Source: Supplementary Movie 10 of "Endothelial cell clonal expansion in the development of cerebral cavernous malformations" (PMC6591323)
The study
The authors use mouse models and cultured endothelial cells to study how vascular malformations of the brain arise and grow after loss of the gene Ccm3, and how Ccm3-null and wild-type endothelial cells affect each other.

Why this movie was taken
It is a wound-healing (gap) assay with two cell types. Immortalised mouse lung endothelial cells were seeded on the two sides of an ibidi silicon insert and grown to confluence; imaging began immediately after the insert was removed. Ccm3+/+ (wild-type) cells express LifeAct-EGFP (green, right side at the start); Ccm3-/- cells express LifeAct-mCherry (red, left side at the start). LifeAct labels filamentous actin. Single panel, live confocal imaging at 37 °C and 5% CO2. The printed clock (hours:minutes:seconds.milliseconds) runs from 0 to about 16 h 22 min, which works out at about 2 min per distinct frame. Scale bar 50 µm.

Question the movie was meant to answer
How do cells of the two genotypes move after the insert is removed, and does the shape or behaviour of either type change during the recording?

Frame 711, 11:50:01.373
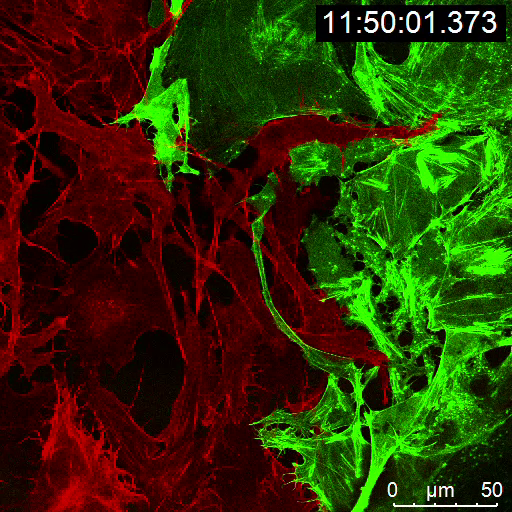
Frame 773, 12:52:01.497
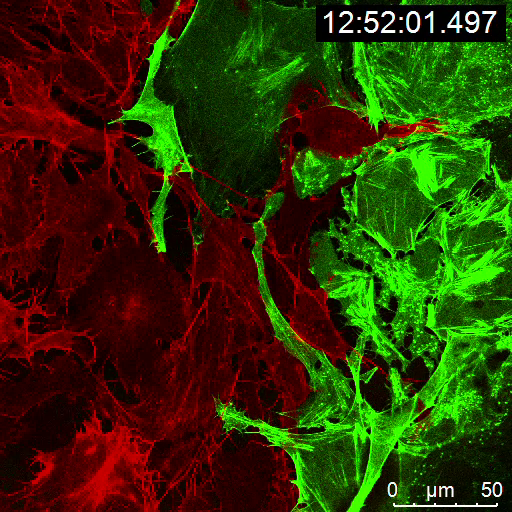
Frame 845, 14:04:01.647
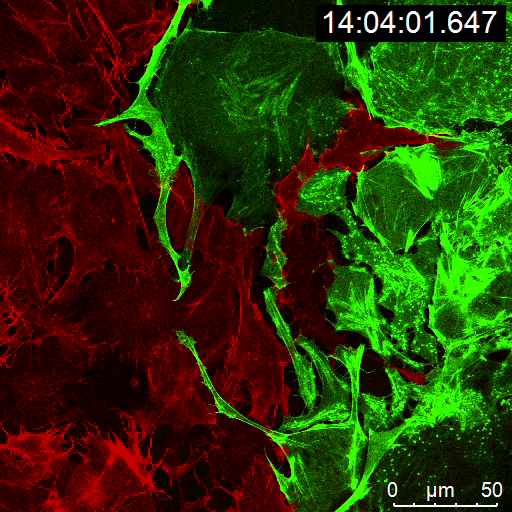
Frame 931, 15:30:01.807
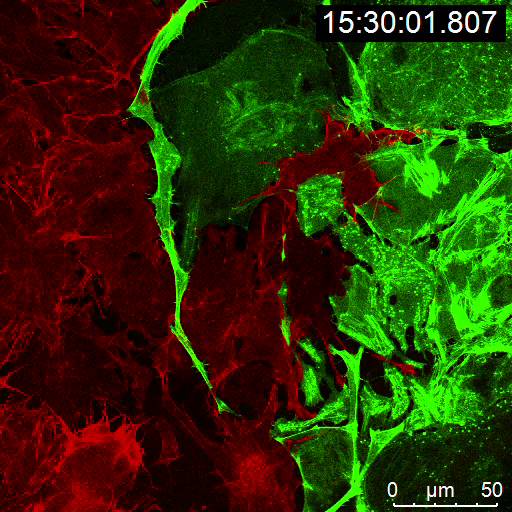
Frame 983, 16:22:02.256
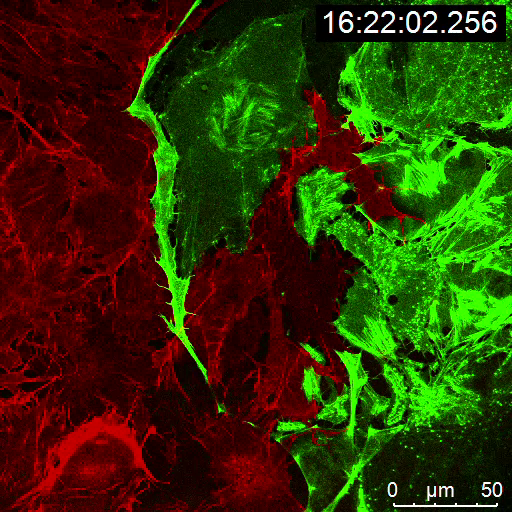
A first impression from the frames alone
Persistent shared actin node from which null spikes radiate across a wild-type margin. Seen: from about 14:28 thin mCherry filaments fan out inside the wild-type cell's outline. From 14:56 they radiate from a focus where LifeAct-EGFP and LifeAct-mCherry overlap, and an overlapping focus with radiating null spikes is still present at 15:30-16:22, while the lobe around it spreads, collapses and refills. The notes describe the cycling lobe but not this fixed focus. Established: cells of two genotypes can form cadherin junctions coupled to actin on both sides. Inference: the node could be a heterotypic adhesion that anchors the null cell while its lamella cycles, so weak adhesion may not be a full description of null cells. An invasive protrusion or a pinned fold of wild-type membrane are alternatives, and projection overlap could mimic a shared structure.

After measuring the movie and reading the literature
Wild-type actin spot stays fixed as invader passes
In one place in one movie, a Ccm3-null endothelial cell pushes back a wild-type neighbour's edge and flows past it while a small actin-rich spot of that edge stays fixed for about 90 minutes; it is probably a pinned remnant, and it was not shown to be an actin structure shared by both cells.

What cannot be settled comes first: the movie has two actin labels and no junction marker or height information, so whether this spot is an adhesion, and to what, is untested. Everything below concerns one node in one movie.

Late in this gap-closure movie a Ccm3-null cell pushes a lobe against the side of a wild-type cell. The first reader saw a lasting spot where both actin colours overlap, with null spikes fanning out, and proposed an adhesion shared by the two genotypes.

The lasting spot is real. It was found in 46 of 46 distinct frames from 14:52 to 16:22 and stays within about 1.6 x 2.5 um while the image does not drift. At 14:28 it was not yet fixed: the same bright feature was the wild-type margin itself, sliding under pressure from the null lobe until it stalled. Around 15:36 the lobe spreads past both sides, wild-type area in the window falls from 460 to 271 um2, and the spot is left as a mostly green island. The green link to the wild-type cell weakens and later partly recovers.

The shared part did not hold up. Red at the spot exceeds its surroundings by 33 grey levels at best and by none at 967-979. Green and red fibres in the fan correlate no better than shifted copies, 0.00-0.04 against 0.01-0.07, while regions holding only wild-type cells reach about 0.6 through channel mixing or compression. Spikes converge on the spot at frames 931-937, but not steadily.

The same movie holds one other clear stump left by a retreating wild-type edge, for about 42 minutes; it is one of eight tracks inspected, most others being tails still joined to cells. Movie 11 has one checked static green spot in the wild-type/wild-type control, lasting 152 minutes, whose origin is not seen. Persistence alone therefore does not require Ccm3 loss, but with one spot no frequencies can be compared.

The best account is a pinned remnant of the wild-type edge, passed by the null lamella; a wild-type attachment to the dish fits nearly as well. That it anchors the null cell is not supported.

Supplementary Fig. 8b shows stills at these times without resolving or mentioning the spot. The nearest paper opened, PMC2845098, already describes endothelial borders that leave a finger overlaid on the neighbour when one side retracts. What remains is one long-lived example at a mutant/wild-type border. Staining for VE-cadherin, N-cadherin and vinculin with z-stacks would decide what holds it.

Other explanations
1. Heterotypic adherens junction anchoring the null cell. For: weak red excess at 907-935, convergence at 931-937, known overlaid finger junctions. Against: excess gone at 967-979; no fibre-by-fibre green-red alignment above shifted controls; spikes not steadily centred; lobe advances and retreats past it. Probability about 0.2.
2. Wild-type focal adhesion or actin patch on the dish, the null cell merely above or below. For: immobility, and a static spot in wild-type/wild-type. Against: nothing decisive; needs z data and adhesion staining. As a complete account about 0.13.
3. Invasive protrusion of the null cell. Against: the spot is green and descends from the wild-type edge. About 0.03.
4. Artefact. For the green spot excluded by drift and continuity; the yellow colour may largely be channel mixing or compression (correlation 0.58-0.66 in wild-type-only regions). As a whole about 0.04.

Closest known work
Nearest: PMC2845098 (opened), HUVEC discontinuous adherens junctions: when one border retracts a finger is left overlaid on the neighbour, and stress fibres of both cells are joined. Same: retraction leaving an overlaid remnant. Differs: one genotype, junction proteins shown, lasts minutes. Left as new: one example of about 90 min at a Ccm3-null/wild-type border, without any marker.
PMC4947187 (opened), PMC8110786 (opened): asymmetric focal adherens junctions under unbalanced pulling, which move with the pulling cell; ours is still.
PMC6119192 (opened): oscillating junction-based lamellipodia (median 6 min) with VE-cadherin attachment as anchor, zebrafish.
PMC9166869 (opened): CCM3-null/wild-type contact drives proliferation and CDH2 expression; passages read show no contact actin foci.
PMC5738342, PMC7815704 (seen in search only): junction-associated intermittent lamellipodia. Hayer 2016 on engulfed cadherin fingers: seen only as a citation, not found to read.

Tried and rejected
Kept: node tracking and drift. Replaced: red percentile in lobe, 0.04-1.00, too noisy. Came out against sharing: fibre-by-fibre green-red correlation against shifted controls; wild-type-only regions, 0.58-0.66, show the measure detects co-variation and that channels mix. Came out against steady radiation: line voting. Downgraded: the automatic search for isolated green foci. Of 8 main-movie tracks inspected, 1 is a clear left-behind stump, about 1 is a strip that breaks up, and most of the rest are points on green tails or tips still joined to cells; so its track counts, 78 in the main movie, 15 and 134 in the two Movie 11 panels, are not used. Not claimed: full detachment.

